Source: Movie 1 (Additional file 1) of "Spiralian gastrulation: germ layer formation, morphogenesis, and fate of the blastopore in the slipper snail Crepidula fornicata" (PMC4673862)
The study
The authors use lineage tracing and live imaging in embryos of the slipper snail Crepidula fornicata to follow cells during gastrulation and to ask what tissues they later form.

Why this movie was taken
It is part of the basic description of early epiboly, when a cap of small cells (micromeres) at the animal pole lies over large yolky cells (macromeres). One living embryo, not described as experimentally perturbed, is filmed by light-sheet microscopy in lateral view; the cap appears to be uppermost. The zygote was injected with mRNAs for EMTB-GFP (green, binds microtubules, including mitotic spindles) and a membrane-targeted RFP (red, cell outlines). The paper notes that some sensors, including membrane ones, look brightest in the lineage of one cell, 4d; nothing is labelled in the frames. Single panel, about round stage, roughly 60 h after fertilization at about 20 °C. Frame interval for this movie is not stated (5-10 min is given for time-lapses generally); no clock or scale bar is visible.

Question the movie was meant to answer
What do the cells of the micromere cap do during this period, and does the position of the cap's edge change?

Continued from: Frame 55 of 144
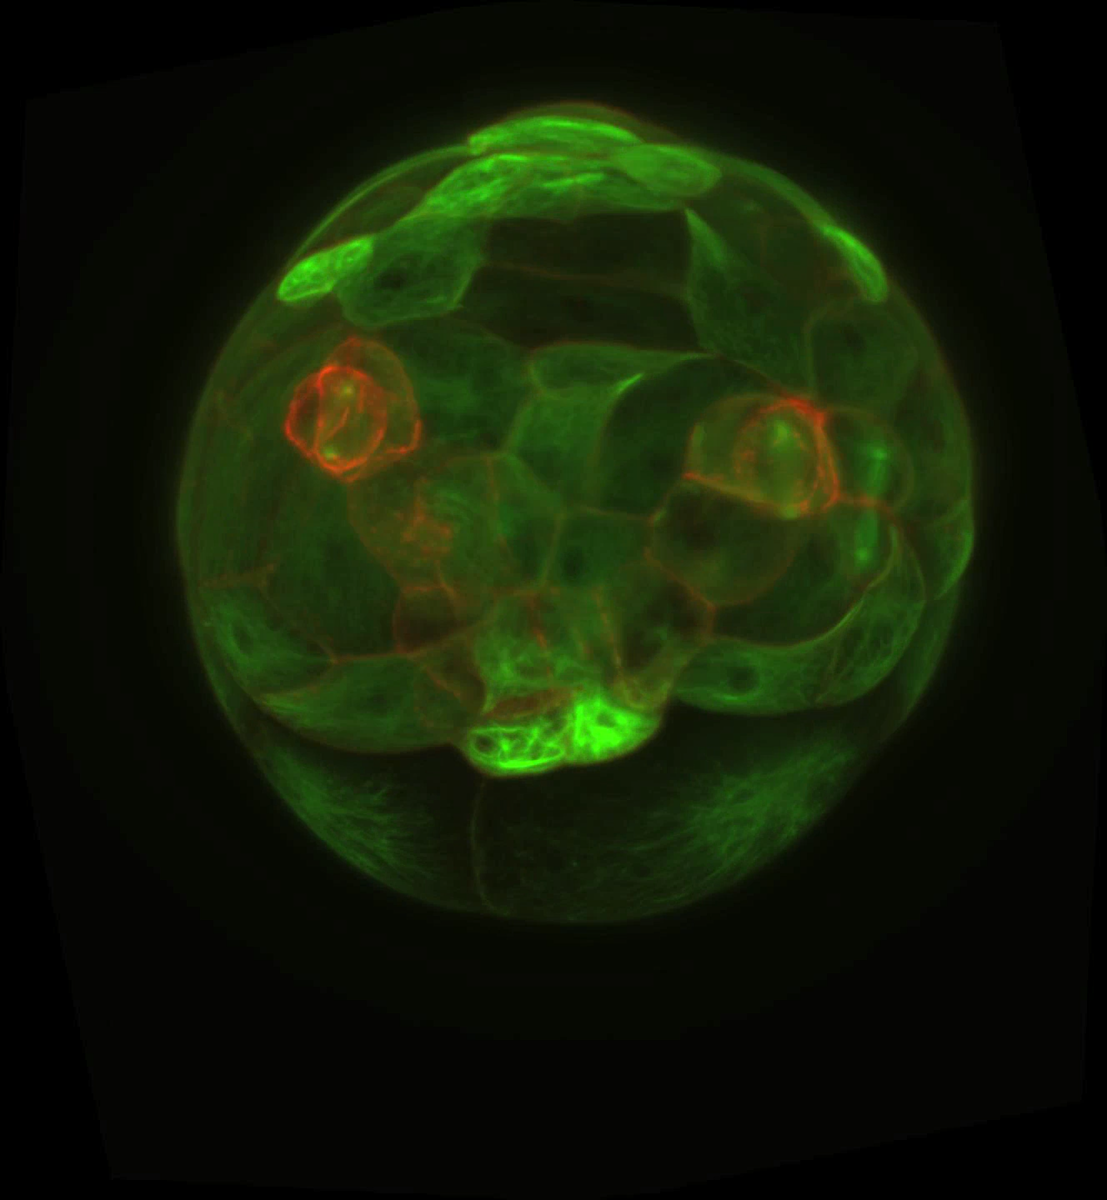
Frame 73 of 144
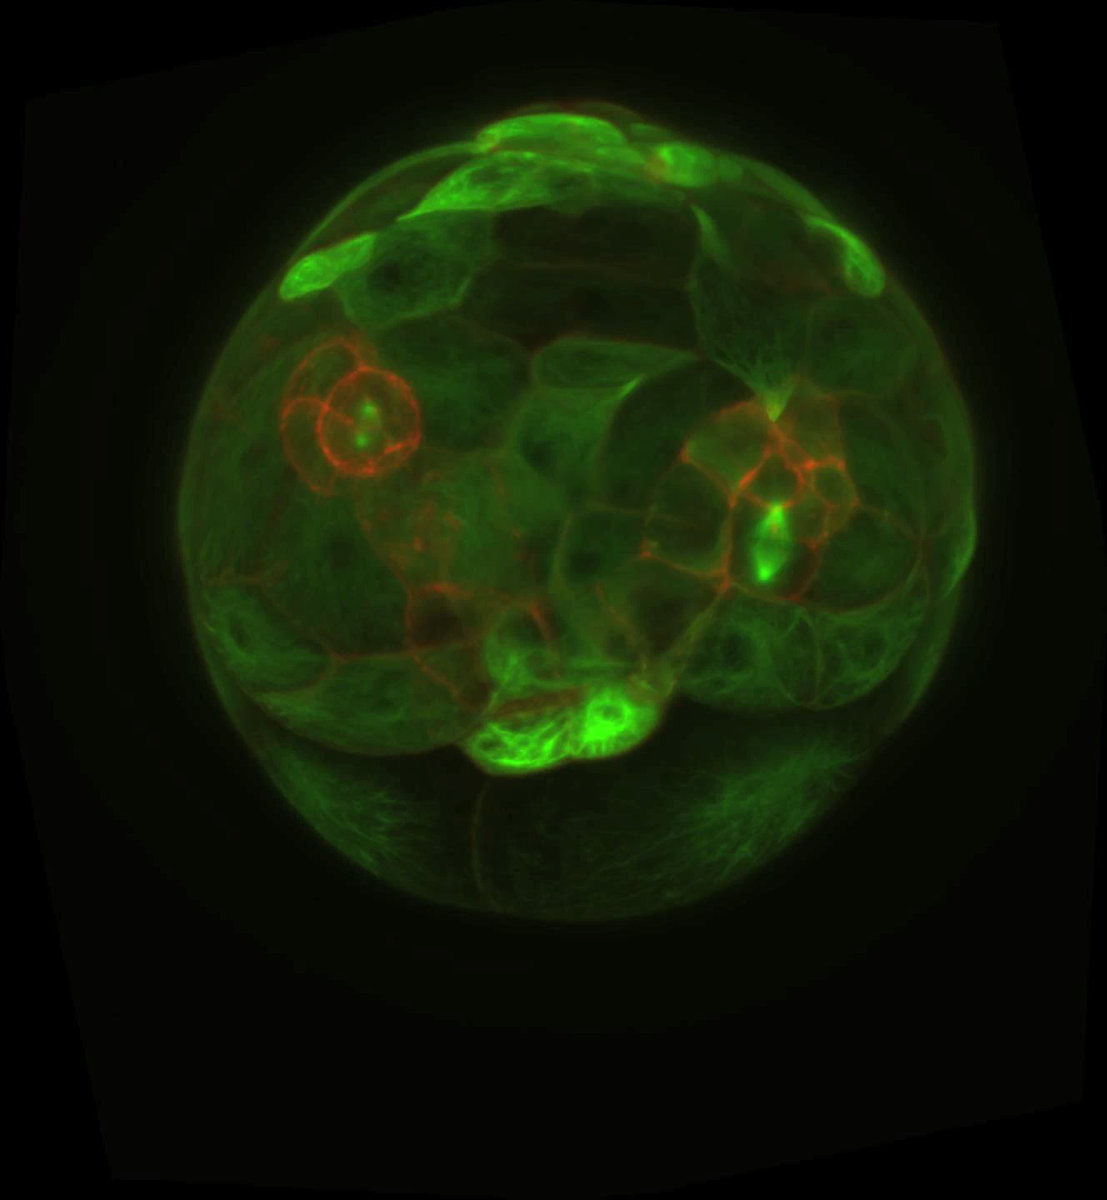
Both probable 4d-lineage cells now finish their long mitoses almost together. Right after frame 55 their asters separate towards opposite ends, and RFP-rich boundaries then partition the daughters, supplying the cytokinesis evidence missing before. On the lateral cell's side, the vegetal daughter looks smaller. In *Crepidula*, the lateral 4d-derived cell 2m² likewise gives a large animal and a small vegetal daughter, the latter a presumptive germ cell (PMC3724503), so this identity is plausible. The asters fade as both pairs return to interphase.

A second wave follows. In the opposite cluster, the medial neighbour rounds up around two close EMTB foci, probably early spindle poles. Just vegetal to the other cluster, a weakly RFP-labelled cell forms two nearly side-by-side asters, then rapidly builds a bright spindle along the animal–vegetal axis. As it expands, the adjacent round cell narrows, the RFP-rich outlines regroup, and a cell above is drawn to a point where microtubules converge. Mitotic rounding probably pushes or pulls these neighbours. Near the animal pole, an EMTB-rich cell also rounds up, bulges a smooth lobe over the deeper cells, then breaks up into compact pieces; this may be a division, but no spindle is clear. The rim makes no vegetal advance.

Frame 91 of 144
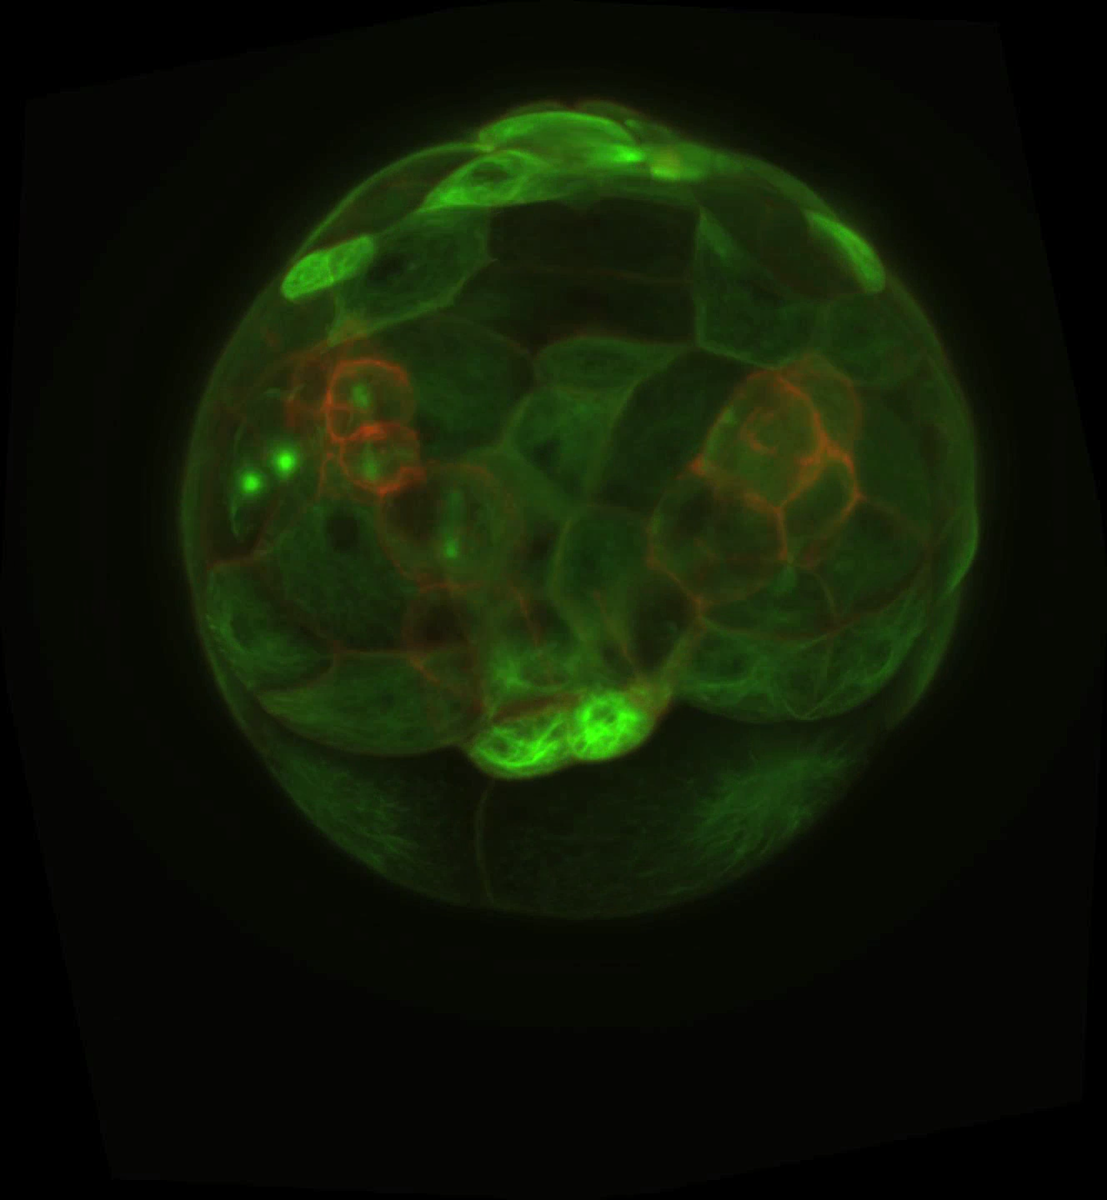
Cells finish one set of mitoses as neighbours begin another. The weakly RFP-labelled cell soon enters anaphase; a furrow separates its daughters along the animal–vegetal axis, and their microtubules fade quickly. As they flatten, the nearby RFP-rich cell and the round medial neighbour broaden, while the pinched cell above regains a wide base, supporting temporary deformation by mitotic rounding. The rim just vegetal to these daughters then bows over the macromeres by about 1.5% of the embryo's diameter, while the opposite flank's edge stays put. It is a slight, local spreading, perhaps helped by the flattening cells.

In the opposite RFP-rich cluster, the medial cell holds two poles for about 20 frames, then divides abruptly into animal and vegetal daughters. Slow mitosis thus recurs in the probable 4d lineage. Its order also fits: in *Crepidula*, medial 2m¹ divides several hours after lateral 2m² (PMC3724503).

Medial and vegetal to that cluster, an RFP-speckled cell forms side-by-side asters that rapidly turn into an animal–vegetal spindle as the cell rounds. Repetition of this turn in several cells suggests active spindle orientation, probably through cortical pulling on astral microtubules. A far-lateral cell has just formed bright paired asters.

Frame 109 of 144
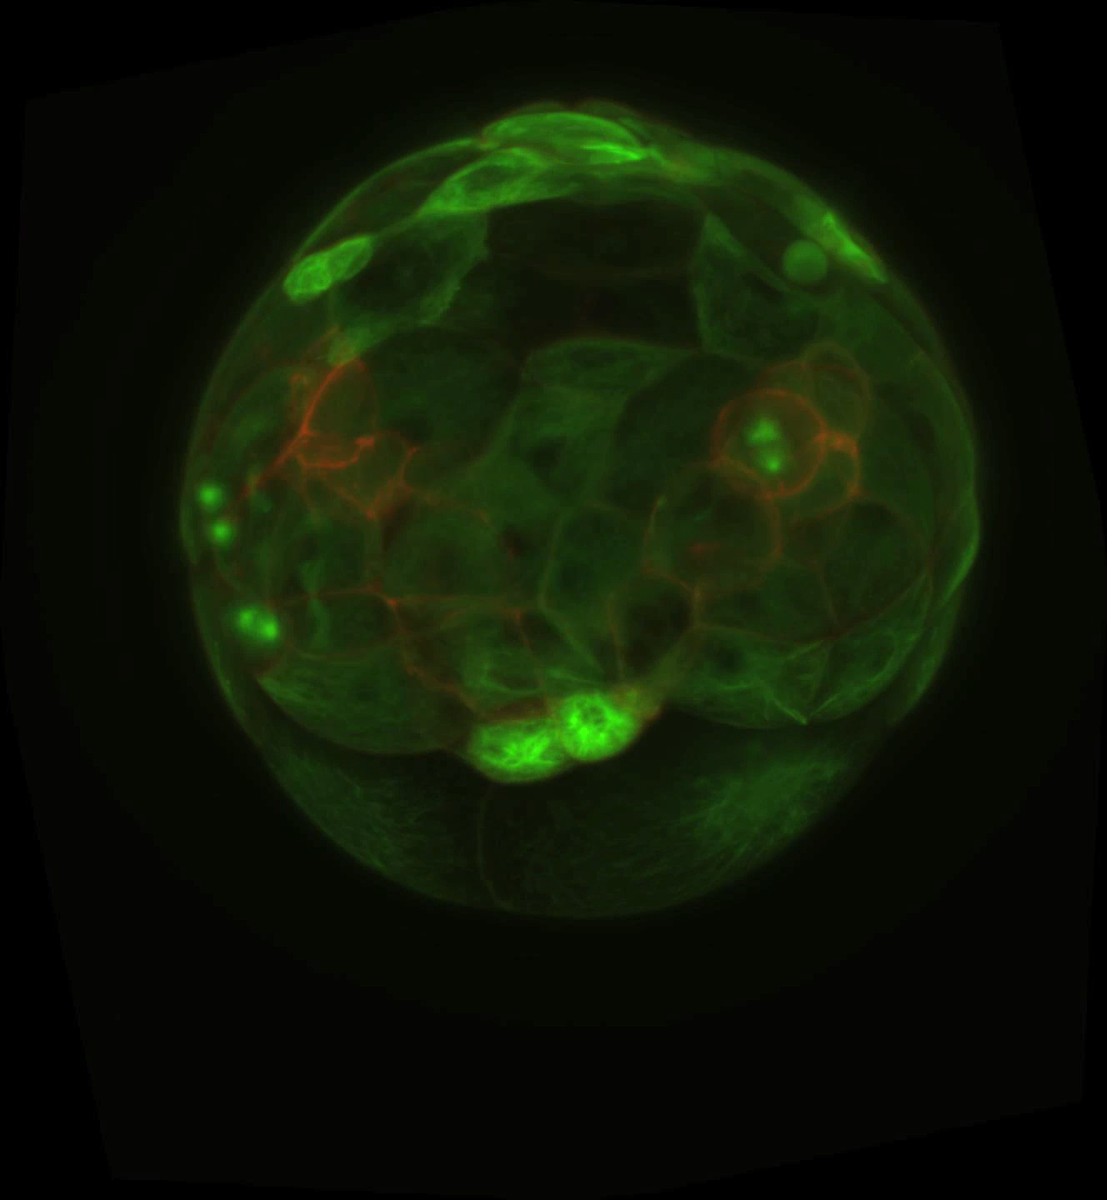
Mitosis passes through neighbouring lateral cells on one flank. The far-lateral asters turn animal–vegetal as their spindle forms; an adjacent vegetal cell then makes asters that align on that axis. Both divide within about nine frames of aster formation, and a new membrane partitions the adjacent cell, leaving a bow-tie-shaped midzone bridge. A third cell nearer the margin then builds a spindle that swings from animal–vegetal to a short, tilted profile, and asters appear in a fourth at the embryo's edge. Local timing cues or shared lineage could explain this sequence. The RFP-speckled cell's spindle shifts towards its vegetal end, and a short new membrane appears beside the RFP-rich cluster, probably an unequal division.

The medial RFP-rich cell across the midline rounds up around an oblique spindle, aligns it, then holds it. It is probably the delayed counterpart of the medial cell that divided earlier, and again slower than the lateral cells.

On that side's upper flank, the EMTB-rich cell rounds up, briefly shows a bright microtubule bar, then flattens against the surface, leaving a smooth sphere beneath it. The sphere has no visible microtubule array, so it could be a shed bleb, a small daughter or a dying fragment. The rim on this side keeps its slight advance.

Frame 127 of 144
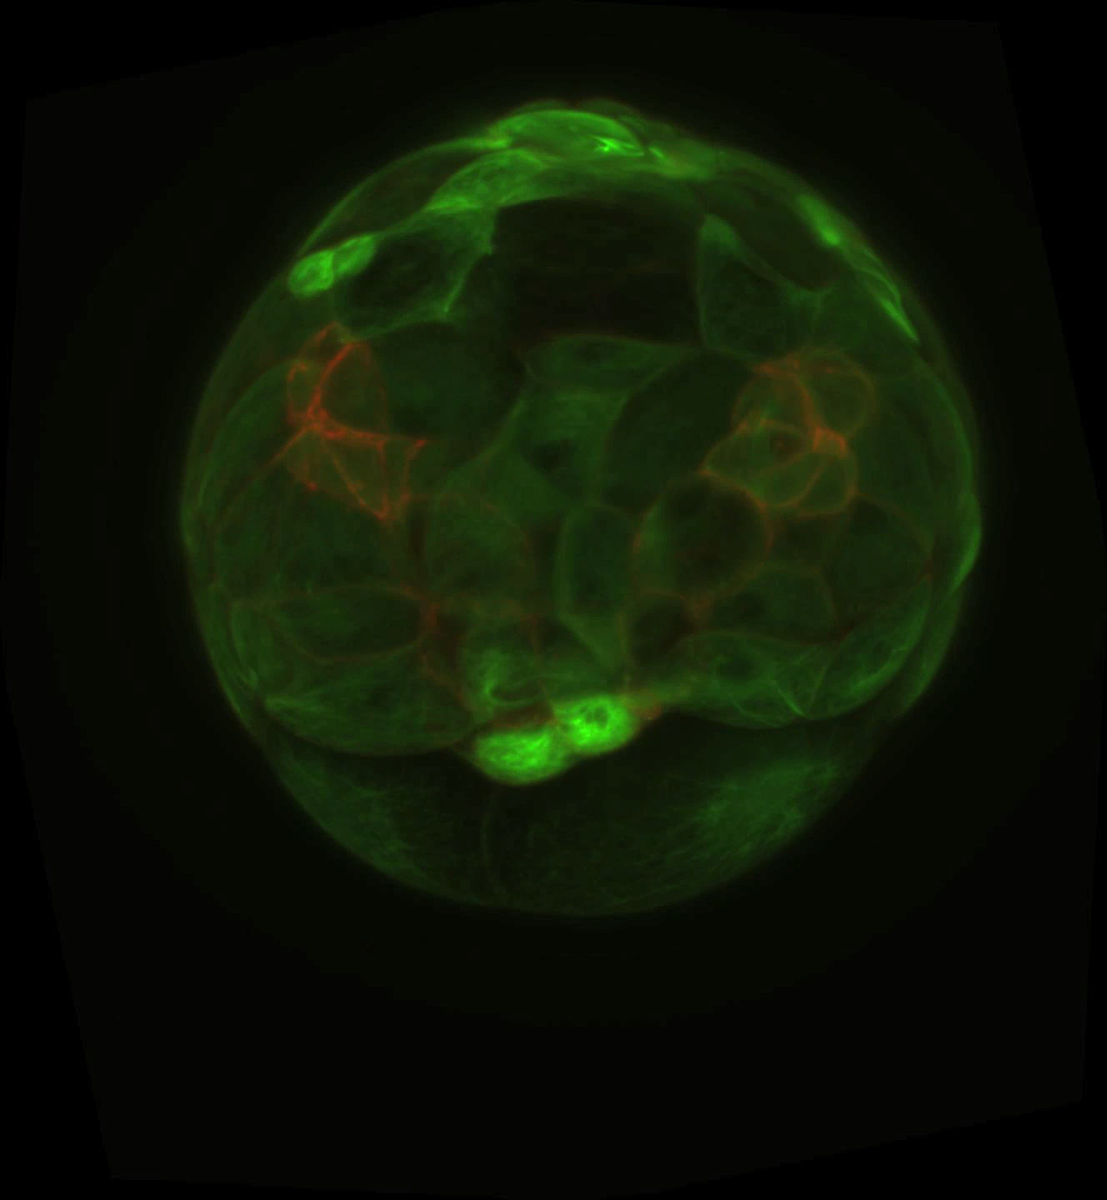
The cap empties of clear mitoses as the last wave finishes and its cells return to interphase. The marginal spindle splits first, at about frame 112, and new outlines and fine filaments replace it, indicating that the daughters have reformed interphase arrays. The medial RFP-rich cell follows: after holding its spindle for roughly 18 frames it enters anaphase abruptly, and a membrane divides it into animal and vegetal daughters, matching its earlier counterpart across the midline and strengthening the bilateral 4d reading. The cell at the embryo's edge splits just afterwards, its EMTB foci separating and fading within a few frames. The bow-tie bridge shrinks to a dot before vanishing, again showing midbody microtubules outlasting cell separation.

In the opposite cluster, the RFP-rich cells broaden and straighten their contacts, probably because dividing neighbours no longer press on them.

The small sphere on the upper flank keeps its size while its EMTB signal drops to background between about frames 111 and 116, so it does not flatten back into the sheet. It more likely lyses, is taken up or sinks out of view. The cell beside it stretches along the surface. The rim hardly moves, so this round adds cells without further epiboly.

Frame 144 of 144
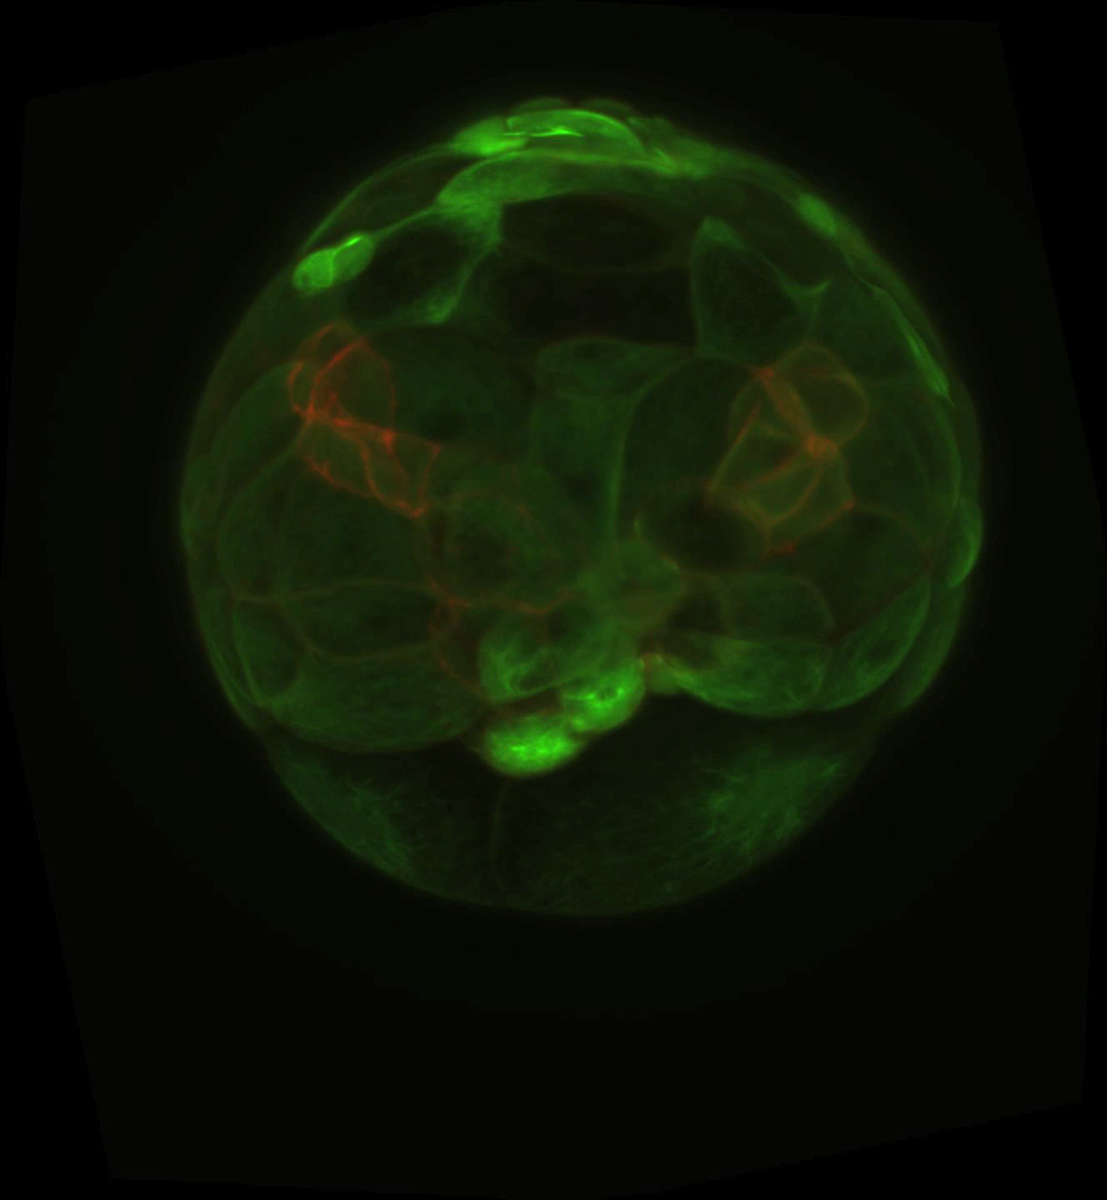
The cap now reshapes locally at its posterior-dorsal midline without a visible spindle. The tall midline cell beside the round, dark cell holds its shape until about frame 135, then within roughly four frames shortens along the animal–vegetal axis into a compact, rounded patch of diffuse EMTB and loses its dark nuclear outline. Its animal neighbour draws out into a thin, straight strand pointing at that patch, while the dark cell narrows and loses its clear outline. Converging contacts suggest a contracting cell under tension, probably through actomyosin, and perhaps one starting to sink inward. Mitotic rounding is an equally open reading, since nuclear loss and rounding fit it, but no asters appear; overlap of cells at different depths could also contribute.

The rim responds mainly here: the upper of the two compact cells shifts toward the animal pole, the pair tilts by about ten degrees more, mostly after the shortening begins, and the adjacent margin rises into a sharper notch. On the same flank the edge settles back slightly; on the other it stays in place. Both compact cells stay EMTB-rich.

Across the movie, repeated divisions add cells without measurable net spreading; the clearest late edge movement is this small local retraction.

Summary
In this *Crepidula* embryo, a micromere cap covers yolky macromeres and gains cells by asynchronous, local divisions. Times are in frames; at the paper's general 5–10 min interval, the movie would span roughly 12–24 h.

The cap is already past the equator at frame 1. An upper-flank cell divides by frame 14, then a large cell beside the midline by frame 24. From about frame 33, mitosis reaches both RFP-rich clusters, probably 4d descendants lying beneath the cap. Their lateral cells hold spindles far longer than ectodermal neighbours and divide together just after frame 55. Their medial neighbours follow, one near frame 89 and its counterpart near 115, while lateral cap cells divide between frames 91 and 127. Dividing cells round up, often set their spindles along the animal–vegetal axis, then flatten, temporarily deforming neighbours. By frame 127 visible mitosis has ceased. From about frame 135, midline cells shorten or converge and notch the nearby edge, without visible spindles.

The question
The cap cells mainly divide, re-flatten and adjust contacts with neighbours, while most of the edge ends where it began relative to the macromeres. Frames 24, 55 and 109 show divisions; any net advance between frames 1 and 144 is too small to separate from drift or slight rotation. On one flank only, the edge bows vegetally by about 1.5% of the embryo's diameter between frames 73 and 91, after a nearby division, and later partly slips back. The clearest edge change is the local retraction at the midline after frame 135.

The movie answers what the cells do clearly for this face, and the edge question partly. Only one side of one embryo is visible, without scale or clock. Slow spreading, movement on the far side, or epiboly slowed by imaging cannot be excluded, although continued division argues against general arrest.

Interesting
1. RFP-rich cells hold spindles for about 18–24 frames, against 8–10 in timed cap cells, with bilateral pairing (frames 33–115). Their order, lateral before medial, and a smaller vegetal daughter match the published 2m² and 2m¹ divisions of the 4d lineage (PMC3724503). This could mean lineage-specific checkpoint timing. The delay is fairly certain and the 4d identity likely; the cause is unknown. Test: lineage-trace 4d, time chromosomes with a histone marker, inhibit the checkpoint, and vary sensor dose.

2. Midline cells shorten, draw a neighbour into a strand, and notch the edge (frames 135–144). This could be actomyosin contraction, perhaps early internalisation, or mitotic rounding. In this species the blastopore narrows by intercalation across the midline at its posterior lip (PMC5603038), but this movie does not show intercalation. The shape change is clear, its mechanism uncertain because cells overlap. Test: optical sections, myosin imaging, and laser cuts of the strand.

3. Asters in several cells swing onto the animal–vegetal axis before division (frames 33–109). This could reflect cell shape or cortical pulling, and in cap cells add cells along the spreading axis. I am moderately sure of the turning, though projection hides tilt. Test: measure three-dimensional angles against prior cell shape, and disturb dynein or planar polarity.

